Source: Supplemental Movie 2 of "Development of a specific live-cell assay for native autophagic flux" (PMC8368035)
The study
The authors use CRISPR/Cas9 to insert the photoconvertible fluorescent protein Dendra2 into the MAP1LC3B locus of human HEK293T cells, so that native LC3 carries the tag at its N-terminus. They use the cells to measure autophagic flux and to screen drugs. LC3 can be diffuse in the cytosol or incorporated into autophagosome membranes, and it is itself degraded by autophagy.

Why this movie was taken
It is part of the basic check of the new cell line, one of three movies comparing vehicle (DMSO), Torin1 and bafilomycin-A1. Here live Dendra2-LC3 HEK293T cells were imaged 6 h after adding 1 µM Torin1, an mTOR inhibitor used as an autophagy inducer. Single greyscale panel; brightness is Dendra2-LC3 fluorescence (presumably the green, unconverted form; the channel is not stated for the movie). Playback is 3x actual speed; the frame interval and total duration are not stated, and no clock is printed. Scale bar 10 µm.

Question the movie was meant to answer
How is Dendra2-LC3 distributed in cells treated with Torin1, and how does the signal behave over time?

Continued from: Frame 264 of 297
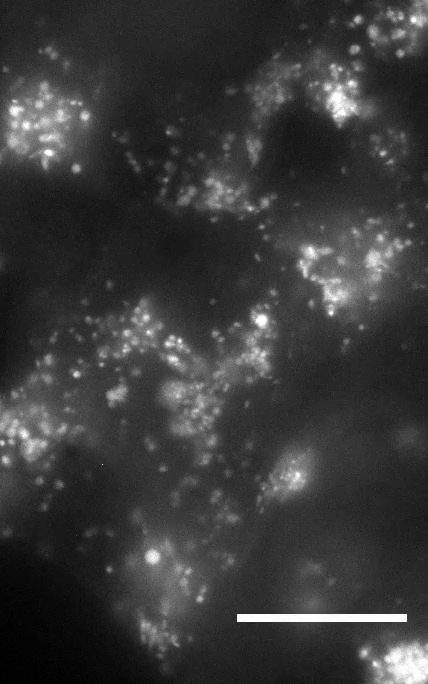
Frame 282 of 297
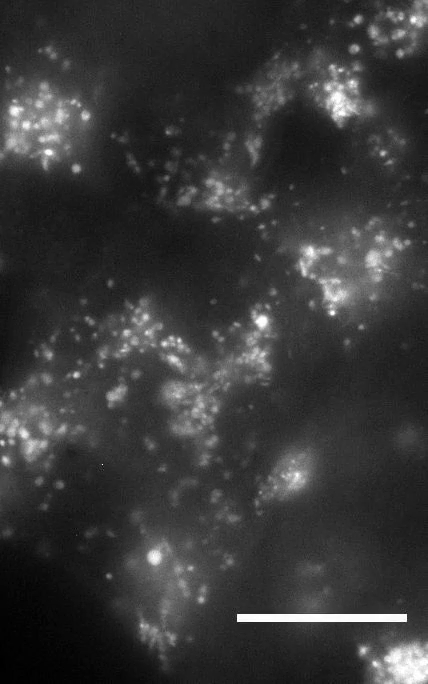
The outlying LC3-positive compartments go on moving independently while the crowded clusters stay anchored. Just beyond the end of the upper-central cluster nearest the mid-right cell, a small round punctum sharpens and travels about 0.8 µm along a nearly straight line, a steadiness that favours motor-driven transport over jostling. To the right of the lower central cluster, the creeping punctum moves roughly another 0.3 µm but also comes apart: a fainter punctum separates from it and ends about 0.7 µm away. They may be two vesicles that had been in contact, or one compartment that divided; no connecting neck is resolved.

At the edge of the lower cell, a lone punctum moves about 0.4 µm, and the isolated one above the scale bar shifts by about half a micrometre. The lower cell's large body moves only about 0.1 µm, as expected for a bulky compartment in crowded cytoplasm.

In the rounded upper-left cell, a bright body keeps its short LC3-positive arms throughout, so they are stable structures: attached tubules or adjoining vesicles. Large bodies persist at nearly steady Dendra2-LC3 brightness, with no visible clearance.

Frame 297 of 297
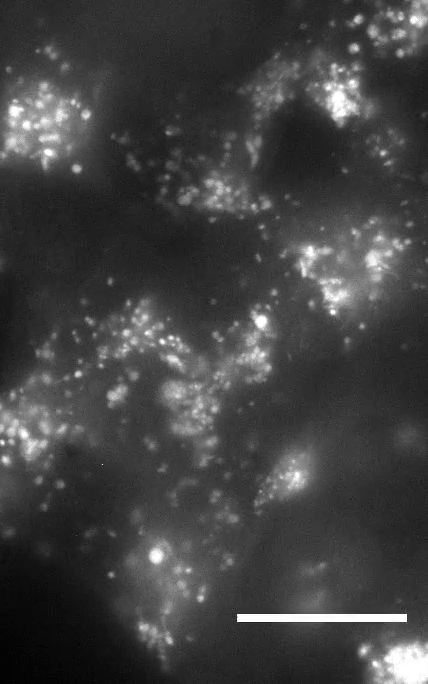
The LC3-positive compartments end the movie with their clusters still anchored and their outliers still remodelling. At the left cluster, a bright compact body carries a beaded process that lengthens over successive images to about 1.4 µm, with one bead standing out some 0.7 µm from it. This could be a tubule with swellings or vesicles leaving in file along a microtubule. The punctum beyond the upper-central cluster moves about another 0.4 µm on the same line, as expected for continued transport.

At the mid-right cell's edge facing the gap between clusters, a small punctum becomes distinct partway through and persists; it may have stepped out of the crowd or moved into focus. Above the scale bar, the isolated punctum drifts on toward the lower cell's haze and loses definition, while a separate diffuse signal sharpens into a slanted streak, so its dimming is not evidence of degradation. The lower cell's large body shifts by under 0.2 µm.

Dendra2-LC3 and haze brighten together in the last image, too abruptly and uniformly to mean new LC3. Over the movie the signal faded by about a quarter in step across cells, as bleaching would do, yet LC3 remains strongly punctate, as expected under Torin1. Demonstrating faster flux needs the vehicle and bafilomycin comparisons, or following a photoconverted pool over hours.

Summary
Under normal conditions mTORC1 restrains autophagy. Torin1 lifts that brake, and LC3 is joined to lipid on growing autophagosomes, which then move along microtubules and fuse with lysosomes. Six hours into the drug, LC3 is already strongly punctate at frame 1: crowded, probably juxtanuclear clusters and scattered outliers lie over a weaker haze. Brightness drops in one field-wide step within the first few frames, the end of the first of several brief rises that recur about every 30 frames and are probably changes in illumination. Beneath them, puncta and haze fade slowly by about a quarter. The DMSO and bafilomycin movies show similar rises and fade even more, so the loss is probably bleaching, not flux.

Large bodies and clusters stay near their places to frame 297. Smaller compartments remodel. A body crosses about 2 µm by frame 69, drawing out a thread that then retracts; a compartment stretches and separates by 33; a process extends from 105 and parts from its cluster by 132; single vesicles run about 0.9 µm (174–192) and 0.8 µm (264–282). Two large round bodies close from 1.4 to 0.6 µm by frame 156. No fusion or clearance is established. Each image is held for three frames; at usual playback rates the movie probably spans only about half a minute, too short to expect much turnover.

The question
The movie answers the question largely for distribution. In Torin1-treated cells, much of the visible Dendra2-LC3 sits on puncta, mostly 0.3–0.5 µm across, with many in dense clusters and others peripheral (frame 1, still so at 72, 144, 222 and 297). In the companion DMSO movie most LC3 is diffuse, with a quarter to two-fifths as many distinct puncta per cell area; bafilomycin also gives many puncta, some crowded and ring-like. That supports a Torin1 effect, with the caution that each condition is one field. Over time, the pattern is stable at the scale of whole cells while small compartments move or deform. Whether it reflects faster formation or slower clearance cannot be told from these movies. That needs Torin1 with and without bafilomycin, or photoconverted LC3 followed over hours.

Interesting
1. LC3-positive threads up to about 1.7 µm long form and disappear (frames 24–84, 105–132), and a beaded one is growing at the end (282–297). One is drawn out behind a moving body and shortens when its far end lets go, which favours a tethered tubule; the others could be vesicles in file. I am fairly sure they are real, but unsure which. LAMP1 and tubulin labels with super-resolution imaging, plus kinesin-1 (KIF5B) knockdown or nocodazole, would help decide.

2. Clustered compartments barely move while outliers step independently: over 14 images tracked puncta typically shift about 0.12 µm where sparse and 0.07 µm where densest. Clusters may be held by dynein near the centrosome or simply be crowded. In HEK293T cells LC3 vesicles travel in both directions and acidic ones go farther (PMC8732932), so maturity may matter too. The contrast is fairly clear; the cause is a guess. Tracking with a centrosome marker, a pH-sensitive tag and dynein inhibition would test it.

3. One LC3 body about 0.75 µm wide in the lower cell persists from frame 1 to 297. It could be a large autolysosome, an LC3-decorated single-membrane vacuole or an aggregate. Its persistence is certain, its identity unknown. LAMP1 and p62 labelling, a pH-sensitive probe and correlative electron microscopy would identify it; ATG16L1 mutants could separate the first two.

